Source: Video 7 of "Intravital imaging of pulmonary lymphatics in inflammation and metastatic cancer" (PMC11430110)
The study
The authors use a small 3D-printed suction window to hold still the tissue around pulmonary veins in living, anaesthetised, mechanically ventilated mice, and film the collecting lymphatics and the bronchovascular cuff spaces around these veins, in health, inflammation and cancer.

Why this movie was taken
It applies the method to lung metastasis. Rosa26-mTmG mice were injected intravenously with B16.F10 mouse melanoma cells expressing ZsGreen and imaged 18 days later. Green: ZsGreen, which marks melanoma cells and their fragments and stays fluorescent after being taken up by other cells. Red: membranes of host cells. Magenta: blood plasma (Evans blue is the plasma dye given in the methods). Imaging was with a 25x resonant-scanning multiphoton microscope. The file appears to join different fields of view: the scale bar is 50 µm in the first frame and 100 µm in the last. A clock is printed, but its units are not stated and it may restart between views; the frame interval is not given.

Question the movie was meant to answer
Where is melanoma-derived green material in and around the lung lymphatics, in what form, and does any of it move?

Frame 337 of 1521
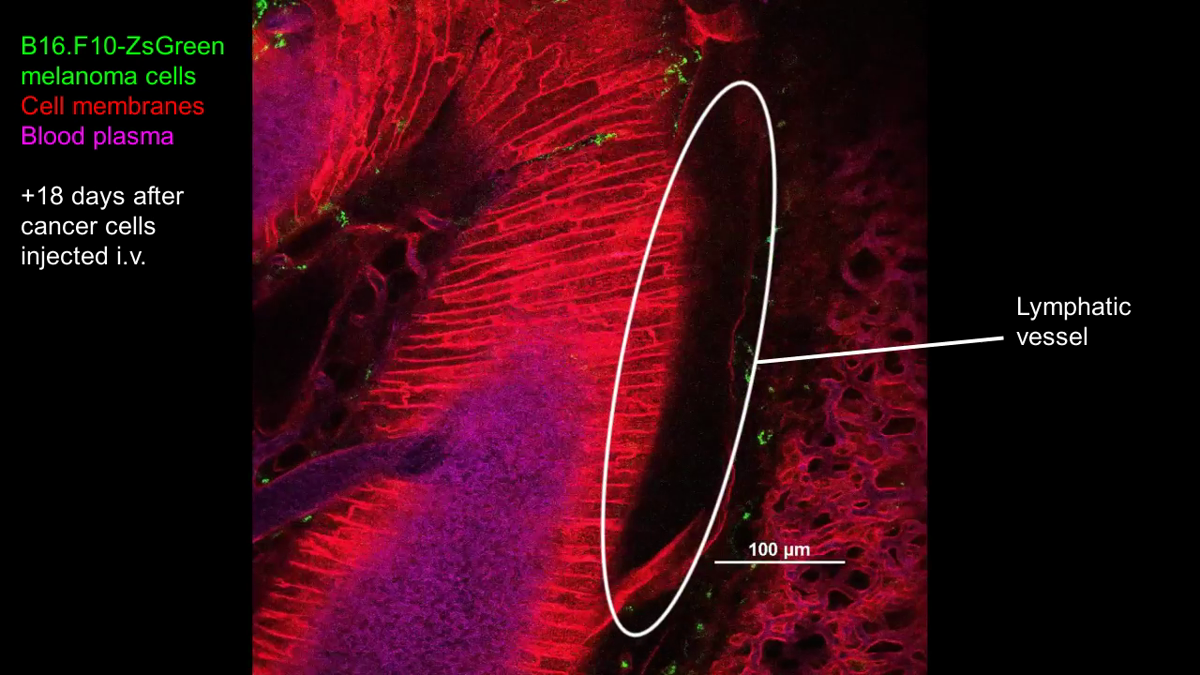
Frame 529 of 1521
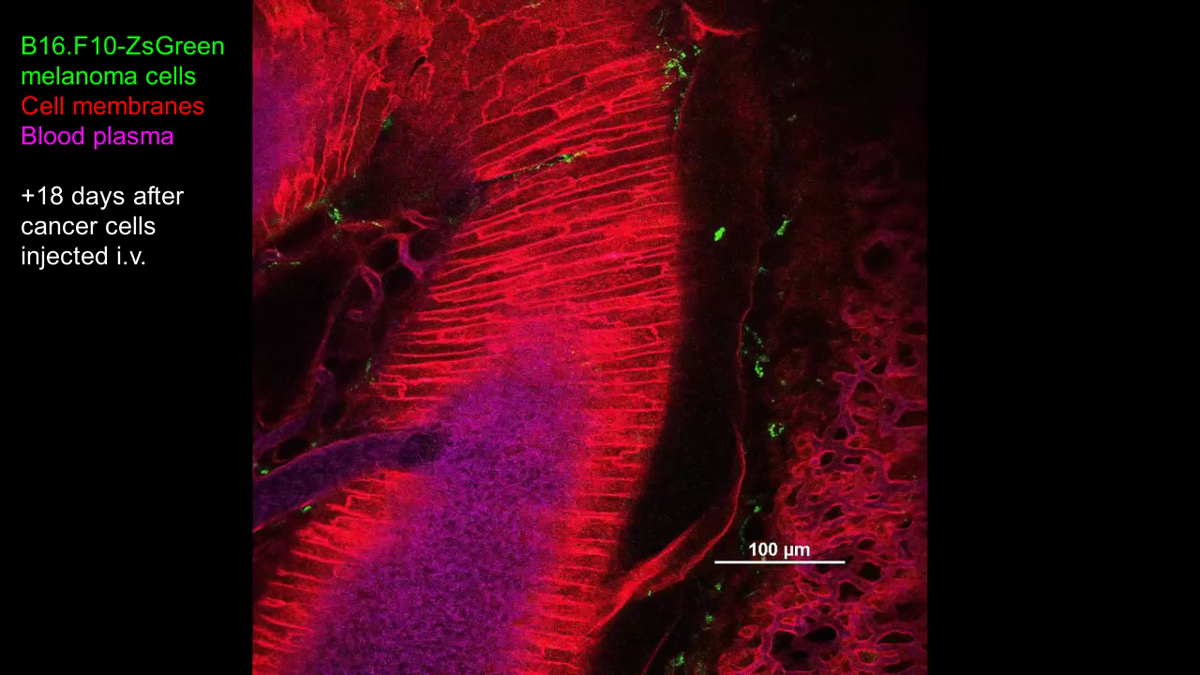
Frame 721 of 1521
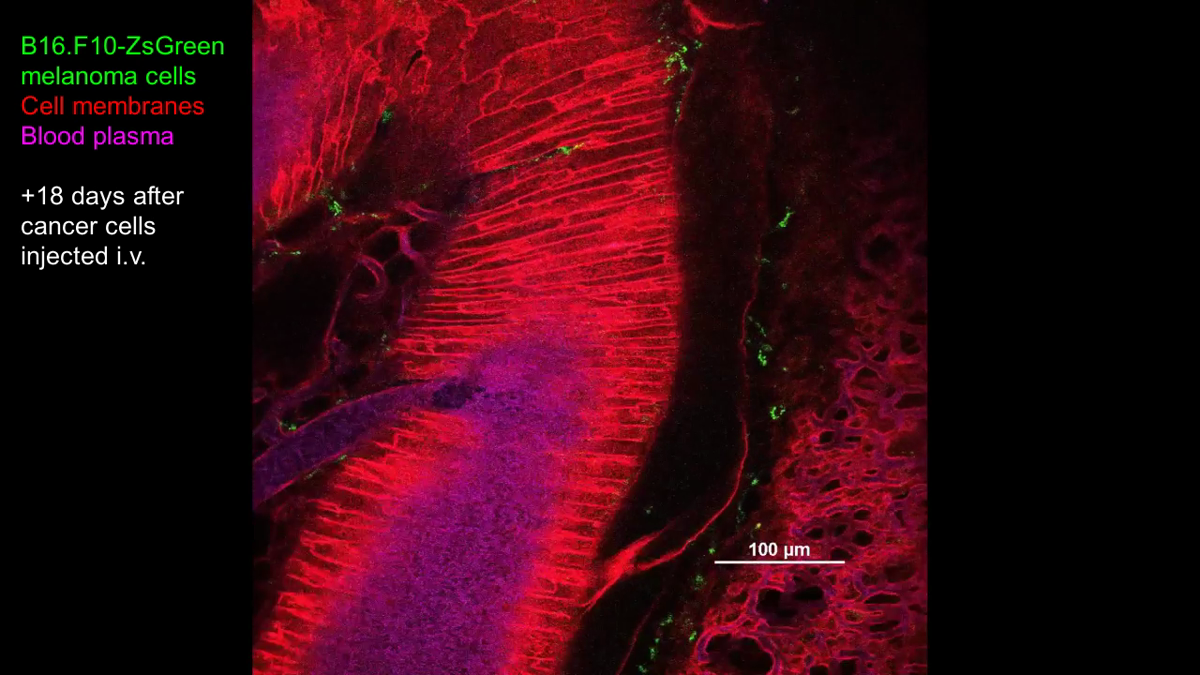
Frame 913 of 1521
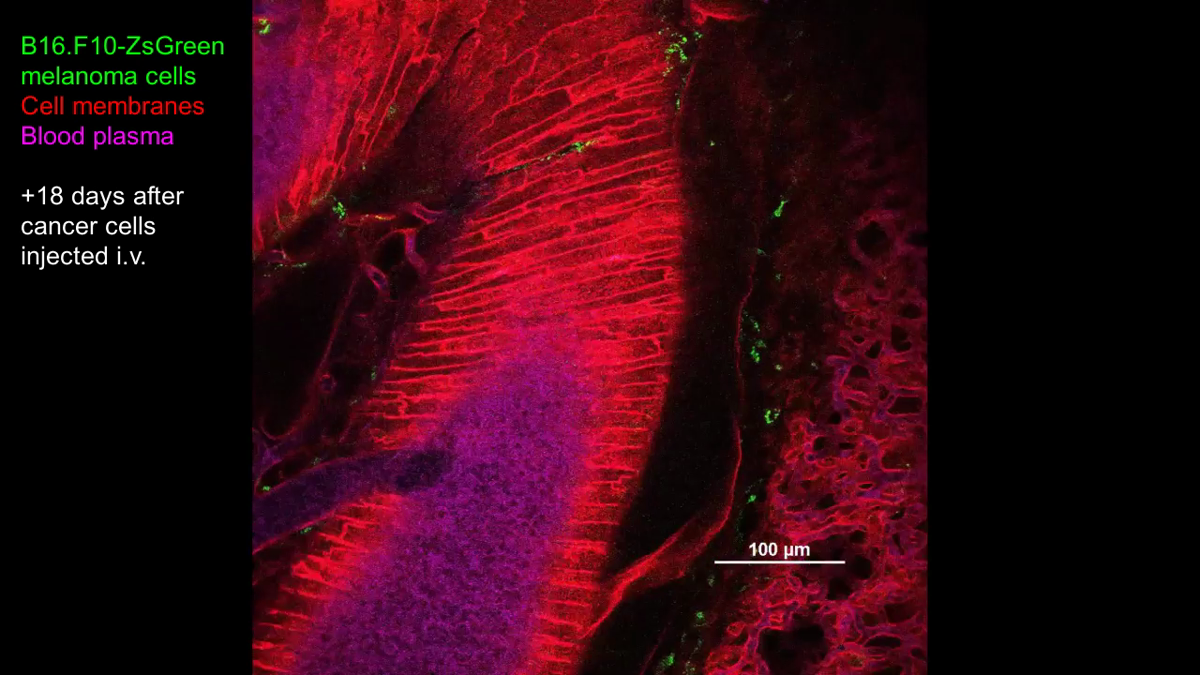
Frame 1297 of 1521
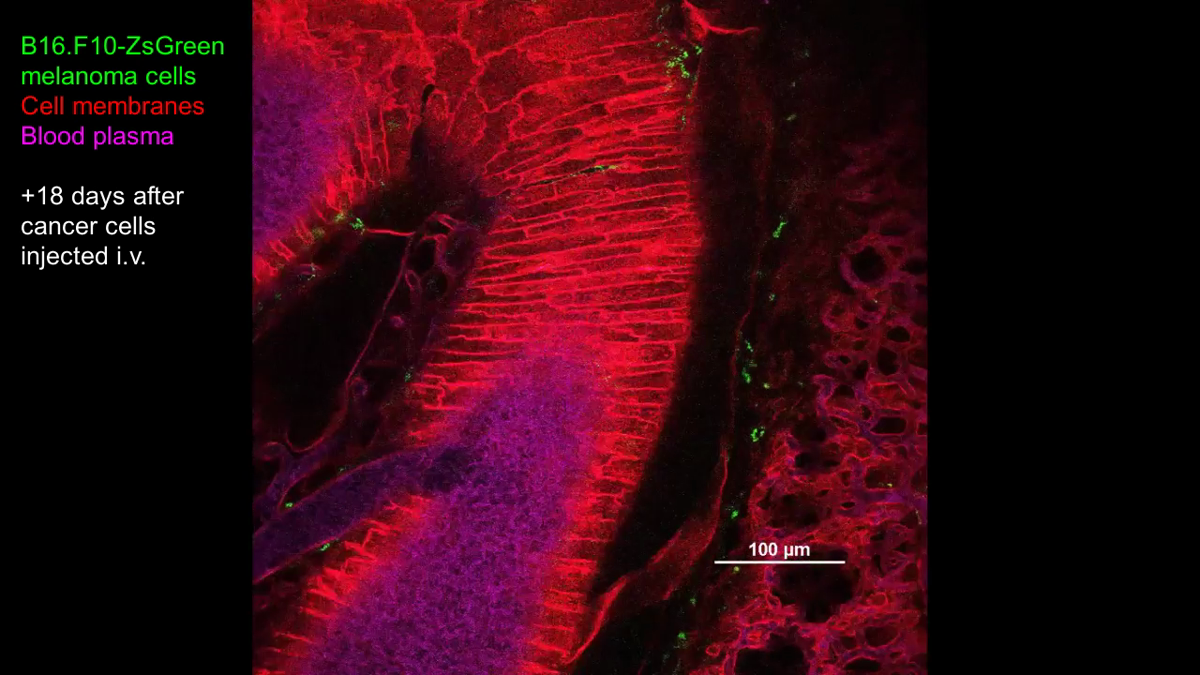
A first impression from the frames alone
A line of melanoma material crosses the muscle sleeve of a pulmonary vein. ZsGreen lies as a row of granules along one seam between muscle bundles. It drops out and returns in the same seam as the layer shifts (337, 739, 869, 913, 1260), so it is a stable deposit. The seam appears to link the connective-tissue wedge to the lymphatic side, with another granule cluster near the lymphatic end of the sleeve. Such a cleft could be a route for fluid, phagocytes or tumour cells across the sleeve, or a place where debris collects. The linear deposit is seen; use as a route is inference, since no granule is seen to move along it.

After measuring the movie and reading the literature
Tumour debris lodged inside a vein's muscle coat
In one field of a lung with melanoma, a stationary row of green, probably tumour-derived specks sits in one thin gap between heart-muscle cells wrapped round a pulmonary vein; the gap opens to the connective tissue on one side but, in the planes filmed, the specks stop about 70 µm short of the lymphatic side.

What cannot be settled comes first. There is no z-stack, no cell marker and no ZsGreen-free control of this tissue, so neither the carrier of the green material nor any route can be tested. Everything below concerns one seam in one field.

Pulmonary veins in mice wear a coat of heart-type muscle. Outside it lies loose connective tissue, the cuff, where collecting lymphatics run. The first reader saw green, melanoma-derived material in a line through this coat and asked whether it marks a path across.

The deposit is there. Small green granules lie in or along one narrow dark gap between muscle cells. In 91 of 322 frames aligned on red alone, green along the seam averages 52 grey levels against 15-21 in nine parallel bands. On the left the gap opens into the connective-tissue wedge between the veins.

Two parts of the description fail. The line hardly drops out: tissue jumps about 30 µm between sampled frames, and the seam was present in 23 of 24 random frames. And it does not cross the sleeve. Granules cover about 67 µm and stop about 71 µm short of the lymphatic-side edge, with none beyond in 0 of 91 frames. The cluster near the lymphatic is a separate cuff deposit.

Nothing travelled along the seam in those 91 frames: the main clump held position to 0.74 µm. An exit out of plane cannot be excluded.

Some measurements weaken the simple picture. The green runs about 1.5 µm to one side of the gap's dark centre, and a weak blue line borders it, so a collapsed small vessel remains possible. Only the main clump is greener than red; tip and tail are red-dominated. The 93% concentration of green in the seam is biased because its band was centred on the brightest object.

My best reading, about 0.6, is debris lodged in an interstitial side pocket of the cuff. Phagocytes are plausible carriers, since ZsGreen accumulates in macrophages of B16 tumours, but that is inference. Granules also appear among muscle in both other fields by eye; the counts there mix tissues and prove nothing.

The nearest result is the source paper itself, which reports melanoma enrichment in cuffs (Fig. 5F,G). Text and supplement that I read do not mention the muscle sleeve, nor do the journal-version passages, whose new figures I did not see. Searches found no such report. What is left as new is the location, in one example.

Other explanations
1. Route across the sleeve to the lymphatic: 0.08. For: gap opens at the wedge and granules lie deep in it. Against: no net movement in 91 frames, row stops about 71 µm short. Exit out of plane not excluded.
2. Wall of, or flow-less, small vessel (collapsed capillary, lymphatic capillary): 0.15. For: plasma-positive vessels run in the sleeve in other fields; here green lies along one border of the gap and a weak blue line runs beside it. Against: no bright plasma lumen and no flow of granules.
3. Melanoma cell process or cells invading along the gap: 0.07. For: the tumour in field 3 has finger-like extensions. Against: separate granules, no change over the clip.
4. Autofluorescence or bleed-through: 0.10. For: tip and tail are red-dominated and granules carry speckled blue; no control. Against: main clump is greener than red and the membranes in parallel bands give much weaker green.

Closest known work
Nearest: PMC11430110 (opened) and journal version PMC11837973 (opened, passages). Same: melanoma material in the tissue around pulmonary veins, same movie. Left as new: its position in a gap within the muscle sleeve, in one seam.
PMC9384993 (opened, passages): ZsGreen from B16-F10 cells detected in high percentages of tumour-infiltrating immune cells, most in macrophages and cDC2. Same marker; differs in tissue and method (flow cytometry of tumours).
PMC4358226 (opened, passages): subcellular melanoma particles captured by lymph-node subcapsular macrophages. Similar process, other organ.
PMC3930634 (opened, passages): mouse pulmonary veins are sheathed by muscle cells inside the lung. Same structure, no tumour.
PMC10428630 (search abstract only): macrophages are ubiquitous in healthy heart muscle.
Eight searches gave no report of this deposit; they match titles and abstracts only.

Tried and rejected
- Drop-out of the deposit: mostly tissue motion; seam present in 23 of 24 checked frames.
- Looped frames: none, minimum RMS difference 13.4 grey levels.
- Creep of granules along the seam: none in 91 registered frames; the same kymograph keeps separate granules as straight tracks and shows brief flashes at the right edge, so it can show change. Motion in the other 231 frames was not measured.
- Granules reaching the lymphatic side in another plane: not seen by eye in three averages; some registrations poor (correlation down to 0.51).
- media-1 and media-3 as ZsGreen-free controls: unusable.
- First sleeve detector discarded: contaminated by the drawn ellipse.
- Tip-to-edge extremes of 0-96 µm are partly mis-detections.
- Component counts in fields 1 and 3 (17-21 and 6-13) not used as evidence: windows mix tissues.

